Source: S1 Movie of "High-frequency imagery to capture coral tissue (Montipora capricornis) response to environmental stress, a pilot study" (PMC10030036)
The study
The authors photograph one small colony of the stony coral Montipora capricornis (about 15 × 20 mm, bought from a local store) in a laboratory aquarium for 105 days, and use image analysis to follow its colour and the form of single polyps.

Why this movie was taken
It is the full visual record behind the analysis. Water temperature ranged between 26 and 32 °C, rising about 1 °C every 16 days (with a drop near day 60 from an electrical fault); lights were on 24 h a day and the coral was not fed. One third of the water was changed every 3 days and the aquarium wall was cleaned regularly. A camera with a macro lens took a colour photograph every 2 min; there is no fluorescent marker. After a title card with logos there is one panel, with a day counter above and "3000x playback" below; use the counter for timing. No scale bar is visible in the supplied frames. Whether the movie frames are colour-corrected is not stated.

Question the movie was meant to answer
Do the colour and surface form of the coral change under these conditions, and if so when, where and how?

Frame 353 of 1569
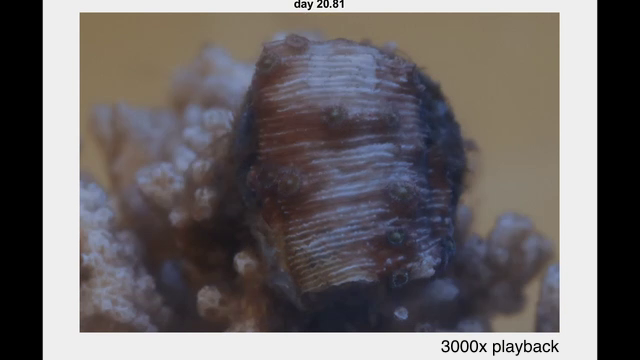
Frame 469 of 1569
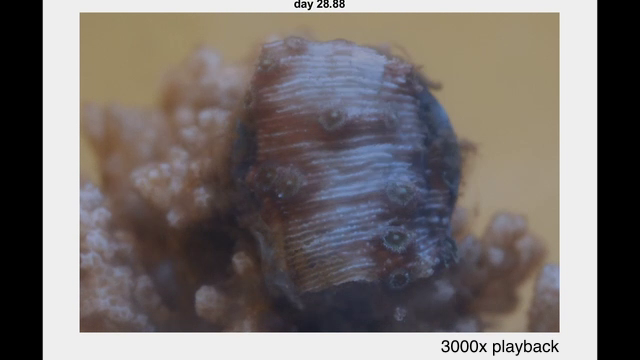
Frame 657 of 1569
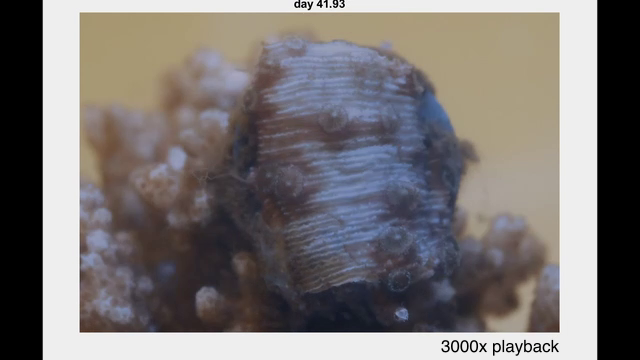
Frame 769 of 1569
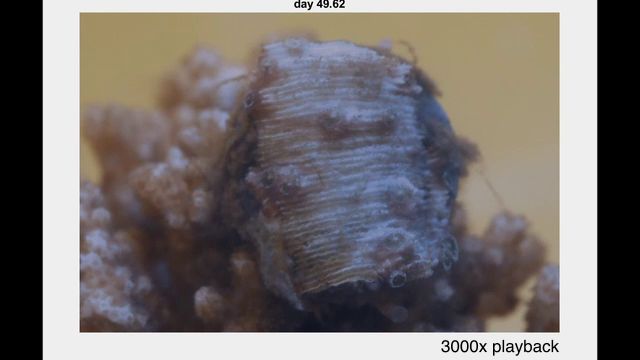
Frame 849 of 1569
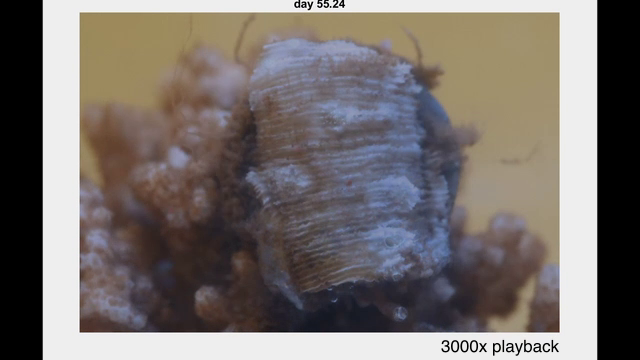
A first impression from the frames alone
Two-step loss: whitened tissue may stay alive for weeks before a thin moving line strips it. Seen: the middle face whitens with soft edges from about frame 353 and stays bright white for weeks. From about frames 583-628 a thin brown line appears on the lower face. In frames 657-673 its segments separate tan, dull ridges toward the lower margin from bright white ridges (middle face) and reddish tissue (low polyp). Inference: if the white ridges were already bare, they should have fouled like the ridges behind the line, so they may have been bleached but still living tissue. The line would then be the true tissue-loss margin, and bleaching and tissue loss two separate processes. This adds to the notes, which favour tissue loss as the main explanation of whitening.

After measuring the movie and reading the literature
Whitened coral surface may outlast its bleaching
On one stressed coral, thin dark edges stripped the surface along parts of the lower face, and the middle face had paled for about four weeks before it fouled, which suggests, without proving, that it was still covered by tissue.

A coral goes white either because its algae leave or because its tissue goes and skeleton shows. This movie probably holds both, but it cannot show whether the white surface was alive: that needs histology or host DNA.

The line is real. A hair-thin dark edge appears on the lower face near day 37-38 and moves right until about day 49. Kymographs show oblique streaks. All six tracked paths move steadily; four of six are fully separate from a time-shifted control, the upper two only partly. Where it crosses darker tissue, 26 of 26 sampled points brighten and turn bluer, then tan. That is what removal of a pigmented covering from skeleton should look like, so I read it as a tissue-loss margin.

Was the white middle face bare before it came? The top face offers a comparison. A sharp-edged patch expands there on days 12.7-24 and stalls. On days 20-34 it tans and darkens, while four of four middle patches keep brightening with little colour change. After day 43.5 three of four middle patches tan; the fourth, at the right edge, still brightens. Median tan onset is day 24-28 at the top and 49-50 in middle patches A and B. So a covering probably stayed on most of the middle face through weeks of paling (0.75), and it was probably living (0.6).

Several results go against a simple two-step story. On the row where the line was tracked best, tan appears near day 45.6 at seven of seven points, although the line passed them on different days, and one point ahead tans then too. Only three of six rows tan left to right. Small middle areas tan early and may have been bare. Already white pixels gain no mean brightness as the line passes. Dark specks agree in one of three middle patches. No single line crosses the whole middle face. Whitening began near day 11, not frame 353.

The source paper calls stage II paling tissue loss 'as opposed to bleaching', yet dates large-area loss to about day 40. Its colony-wide colour plot cannot separate the two. The pixels suggest its reading suits the top patch better than most of the middle face. The second front starts near a logged temperature step, an association in one colony.

Bleached tissue existing beside, and apart from, tissue-loss margins is known (related cases). What remains is a daily, within-frame view in one colony: a useful caution about reading white as bare, not a new process.

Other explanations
1. Middle face already bare from about day 20 (the source paper's lateral tissue-loss reading). For: top patch sharply bounded then; some small middle areas tan early; no tan locking to the line on row 222. Against: no sharp edge seen crossing the middle face before day 38; 4 of 4 middle patches stay unfouled while the top fouls. Likelihood 0.15-0.2 for most of it; probably true for the top patch and possible for small areas.
2. Line is the leading edge of an algal or bacterial film. For: brown, and tan follows. Against: pigment disappears and the surface becomes brighter and bluer first (26 of 26 darker points). Likelihood 0.1. A microbial band riding on a tissue margin is not excluded.
3. Dead but attached tissue or mucus film on the white face. For: no polyp stands within the white area. Against: unfouled for weeks beside active polyps. Likelihood 0.2 (part of the 0.75 above).
4. Lighting, wall fouling, focus or drift. Background has a sawtooth, divided out; within-frame comparison remains. As cause of the line: under 0.03. As cause of clustered dates (near days 19, 43, 45.6): likely for part.
5. Later fouling in the middle from local shading or settlement differences. Not excluded; 0.15. Does not explain the line.

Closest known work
Nearest: PMC3577774 (opened in passages): bleached Caribbean corals with a rapid tissue-loss disease; lesions and bleaching told apart by absence or presence of tissue; margins 0.05-0.55 cm/day. Same: bleached tissue and a tissue-loss margin are separate. Differs: field, transmissible disease, mostly faster.
PMC10030036 (source, opened): same movie; dates large-area loss to about day 40 but calls the stage II paling tissue loss.
PMC12327659 (opened in passages): Siderastrea siderea bleached lesions, some progressing to tissue loss, some resolving; photographs about every 2 months.
PMC11702357 (opened in passages): Montipora capitata; tissue integrity, not bleaching severity, predicted mortality. No moving margin.
PMC12007495 (opened in passages): dead skeleton told from bleached live tissue by turf texture; coarse timing.
PMC10433994 (opened in passages): polyp bail-out with coenosarc degradation; I saw no polyp detach here.
PMC3466290, PMC3233547 (abstracts only): Montipora and Acropora white syndromes.
Left as new: only a daily view of paling, margin and later fouling in one small Montipora capricornis, with a within-frame comparison patch.

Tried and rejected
Pixel-wise dip-time map: noisy outside two patches, replaced by ridge paths. Ridge texture as a test of bareness followed focus and light, not line passage. Dark specks: supportive in patch B only, 1 of 3 middle patches. Tan onset locked to line arrival: not found on row 222, irregular on row 216. Brightening at already white pixels: 8 of 11 against day -4, mean unchanged from day -2. Path 266 did not brighten within 2 days. Two upper paths failed to be clean against the dip control (76% and 50%). Day of minimum R/B clusters near days 19 and 43, so is partly shared lighting.

